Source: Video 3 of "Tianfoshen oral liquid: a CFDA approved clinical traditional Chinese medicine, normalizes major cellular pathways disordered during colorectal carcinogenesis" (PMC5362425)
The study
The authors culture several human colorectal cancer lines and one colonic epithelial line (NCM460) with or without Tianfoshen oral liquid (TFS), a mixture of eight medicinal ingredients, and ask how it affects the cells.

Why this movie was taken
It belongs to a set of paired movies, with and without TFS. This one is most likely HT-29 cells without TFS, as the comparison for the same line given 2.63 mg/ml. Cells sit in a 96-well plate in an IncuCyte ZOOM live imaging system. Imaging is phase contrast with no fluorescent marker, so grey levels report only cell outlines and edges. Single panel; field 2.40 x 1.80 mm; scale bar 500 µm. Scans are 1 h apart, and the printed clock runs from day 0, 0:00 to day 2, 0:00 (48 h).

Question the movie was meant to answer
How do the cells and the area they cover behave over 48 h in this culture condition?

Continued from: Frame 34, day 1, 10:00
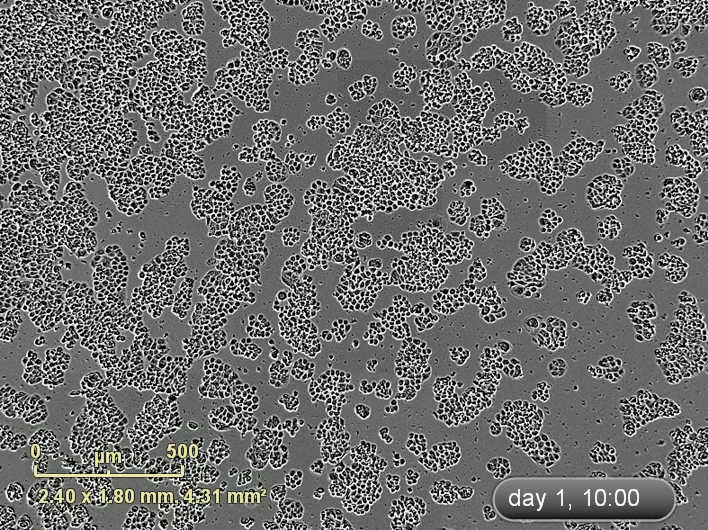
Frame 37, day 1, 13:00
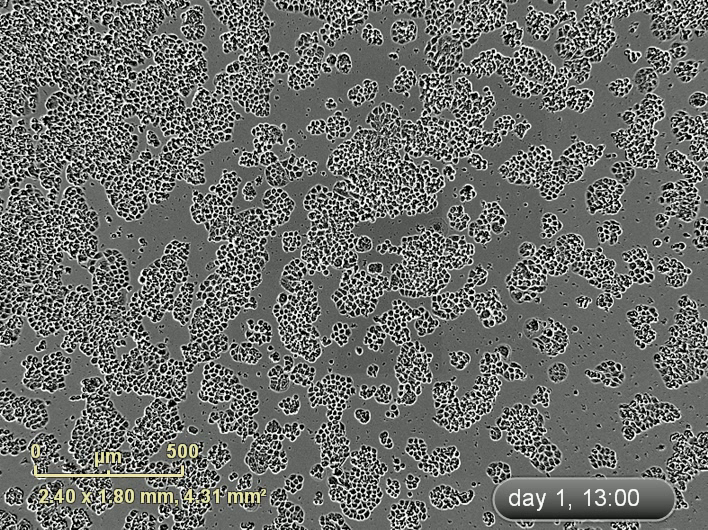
The cells keep smoothing and tightening the colonies they already belong to while the colonies widen slowly. On the denser side, two small neighbouring clumps close the cleft between them and become one island. Toward the sparser side, a ragged, curved island draws into a smooth crescent, and the bulging string of cells below the winged colony becomes a rounder lobe by 12:00 and stays so. Cadherin contacts probably lengthen between neighbours while actomyosin along the free edge pulls in protruding cells.

Not every contact becomes a merger. Above the winged colony's outer lobe, the small round clump that has lain against it since the first night is still a separate, compact block, with a clear gap beside it from 11:00. Its cells probably hold one another more strongly than they hold the lobe. The lobe's own margin is jagged at 11:00 but rounder by 13:00, and its narrow neck to the neighbouring colony holds.

Isolated islands stay anchored and keep growing. Covered area rises from about 56% to 58% of the field, and no widespread loss is visible.

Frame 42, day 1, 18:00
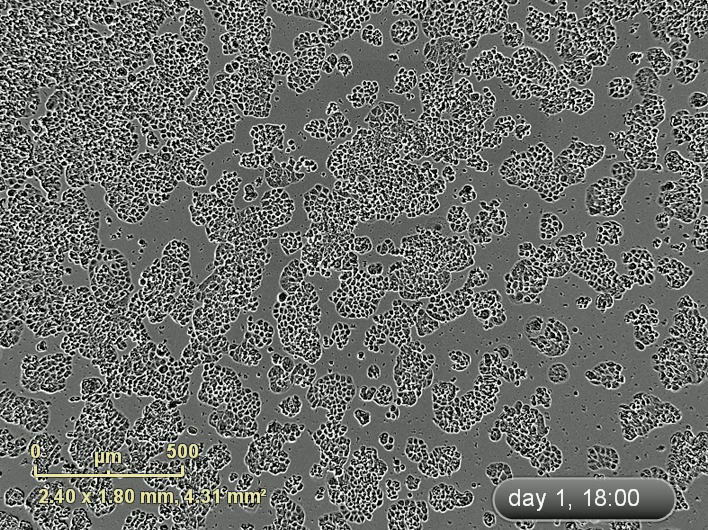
The cells in the central colonies take on a finer appearance, but much of the change arrives everywhere at once. Between 14:00 and 15:00 cell outlines soften in almost every colony across the field, unlike the earlier local switches, so a focus change probably contributes. Against that background, the lower part of the colony just below the large central one becomes a finer, polygonal mosaic with a smooth, rounded lower margin, still present at 18:00, and the upper lobe of the large colony keeps broad, flat cells and joins its neighbour more fully. Some real flattening is likely, because the softening deepens over the next hours and a small wedge below gains straight sides and a pointed corner from about 16:00, as edge cells gripping the plastic would.

Elsewhere tightening is less secure: the upper arm of the crescent island turns lumpy again by 18:00, so its smoothing was partly temporary. On the sparser side, an island extends its margin around the round, ringed body that long sat beside it, taking it inside a shared outline.

Covered area rises from about 58% to 63% of the field, and outlined cells increase in step. Isolated islands stay anchored and keep enlarging, so division probably goes on adding cells.

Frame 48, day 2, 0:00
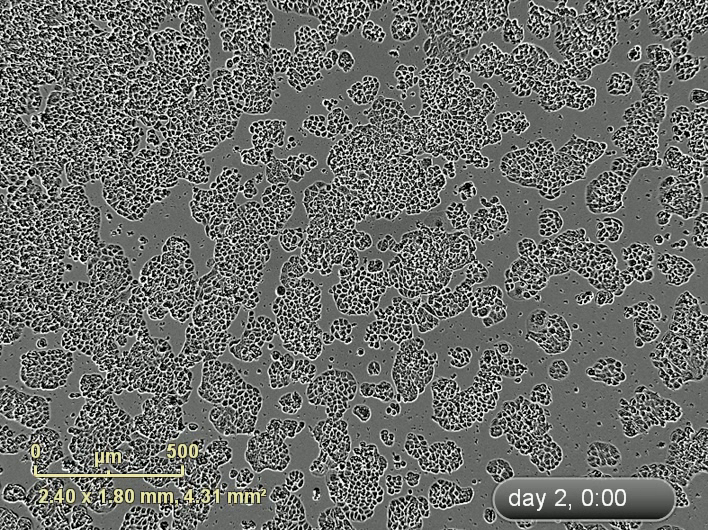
Over these last six hours, the colonies finish joins, round their margins and keep enlarging. On the denser side, an island with finer cells merges into the main sheet and leaves only a small enclosed gap. Toward the sparser side, a rounded island joins the chain above it along a broader front, and the elongated island below the central colonies becomes a smooth oval. Cadherin contacts are probably lengthening while edge actomyosin tightens.

The flat mosaic below the large central colony shows its cells more separately at about 21:00, but only briefly; by 22:00 outlines soften again in most colonies. Such a shared change may be partly focus and partly cells packing into flatter sheets. A round, dark cell at the tip of a neighbouring elongated island persists throughout, too long for ordinary mitosis; arrest, dying or loose attachment is likelier.

After 48 h, cells cover about two thirds of the field, against a quarter at the start, and the separately outlined cells have increased about 2.7-fold. The colonies have therefore grown substantially as well as merged. Isolated islands gained cells without any partner to merge with, so division best explains most of the increase. A third of the plastic remains bare and no widespread loss is visible.

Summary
The cells, most likely HT-29, behave as cohesive epithelial islands: they hold the plastic and their neighbours, and colonies enlarge and merge without scattering. For the first three hours covered area stayed flat while loose grape-like clumps rounded up and joined locally. Lengthening E-cadherin contacts and edge actomyosin tension probably drove this, though no label tests it. From about 4:00 coverage rose steadily. Colony interiors repeatedly switched between fine texture and separately outlined cells, often reversibly and out of step with neighbours. From day 0, 20:00 to day 1, 8:00, the central islands fused into larger colonies, and by day 2, 0:00 the denser side was nearly continuous.

Growth came mainly from added cells. Separately outlined cells about doubled in the first day and reached roughly 2.7 times the starting number by 44–48 h, while the area per outlined cell stayed near 470 µm². Isolated islands that merged with no other island went from about 2 to 10, 5 to 19 and 8 to 32 outlined cells. Division is the best explanation, although no single mitosis can be followed at this scale and packed or stacked cells make the counts rough. No widespread loss was visible.

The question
The movie answers it for covered area: cells occupy about 25% of the field at day 0, 0:00, 42% at day 0, 20:00, 46% at day 1, 0:00, 56% at day 1, 10:00 and 67% at day 2, 0:00. Absolute values depend on where a cell's halo is cut off, but the steady rise does not. About a third of the plastic remains bare, mostly toward the sparser side. In the paper's next movie, probably the same line with 2.63 mg/ml TFS, islands start at the same 25% cover but reach only about 37%, with about 1.4 times the outlined cells. This supports reading the present movie as the untreated well and suggests that TFS slows net growth, but it compares one field with one field, and the order of the files is the main evidence for their labels.

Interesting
1. Neighbouring islands alternate between fine and outlined interiors, such as the central triangular colony (day 0, 10:00–17:00). Cortical tension or cell height may fluctuate. I am confident of the changes and unsure of the cause. Not every change is local: between day 1, 14:00 and 15:00 almost all colonies soften together, which points partly to focus. Test with z-stacks, E-cadherin and myosin reporters, and low-dose blebbistatin.

2. Seven well-isolated islands grew about 2.7- to 5.5-fold in area over 48 h, and those starting with only a few cells were among both the slowest and the fastest. Small groups therefore do not simply lack neighbour-derived signals; their founders may differ in cycle time or health. Confidence is moderate, because the sample is small and trimming halos exaggerates growth of tiny islands. Test with nuclear and cell-cycle reporters, tracking growth against starting cell number.

3. A few large, round, ringed cells seem never to divide. One sits in the notch of the central triangular colony from the first scan and is squeezed between closing sheets. One beside a sparse-side island is enclosed by it between day 1, 10:00 and 16:00. A lone one beside the double island thins from a compact body about 30 µm wide to a pale disc about 80 µm wide. They could be arrested or giant cells, or slowly dying ones. Confidence is high that they persist and low on what they are. Test with membrane and DNA dyes, a caspase reporter and a senescence stain.

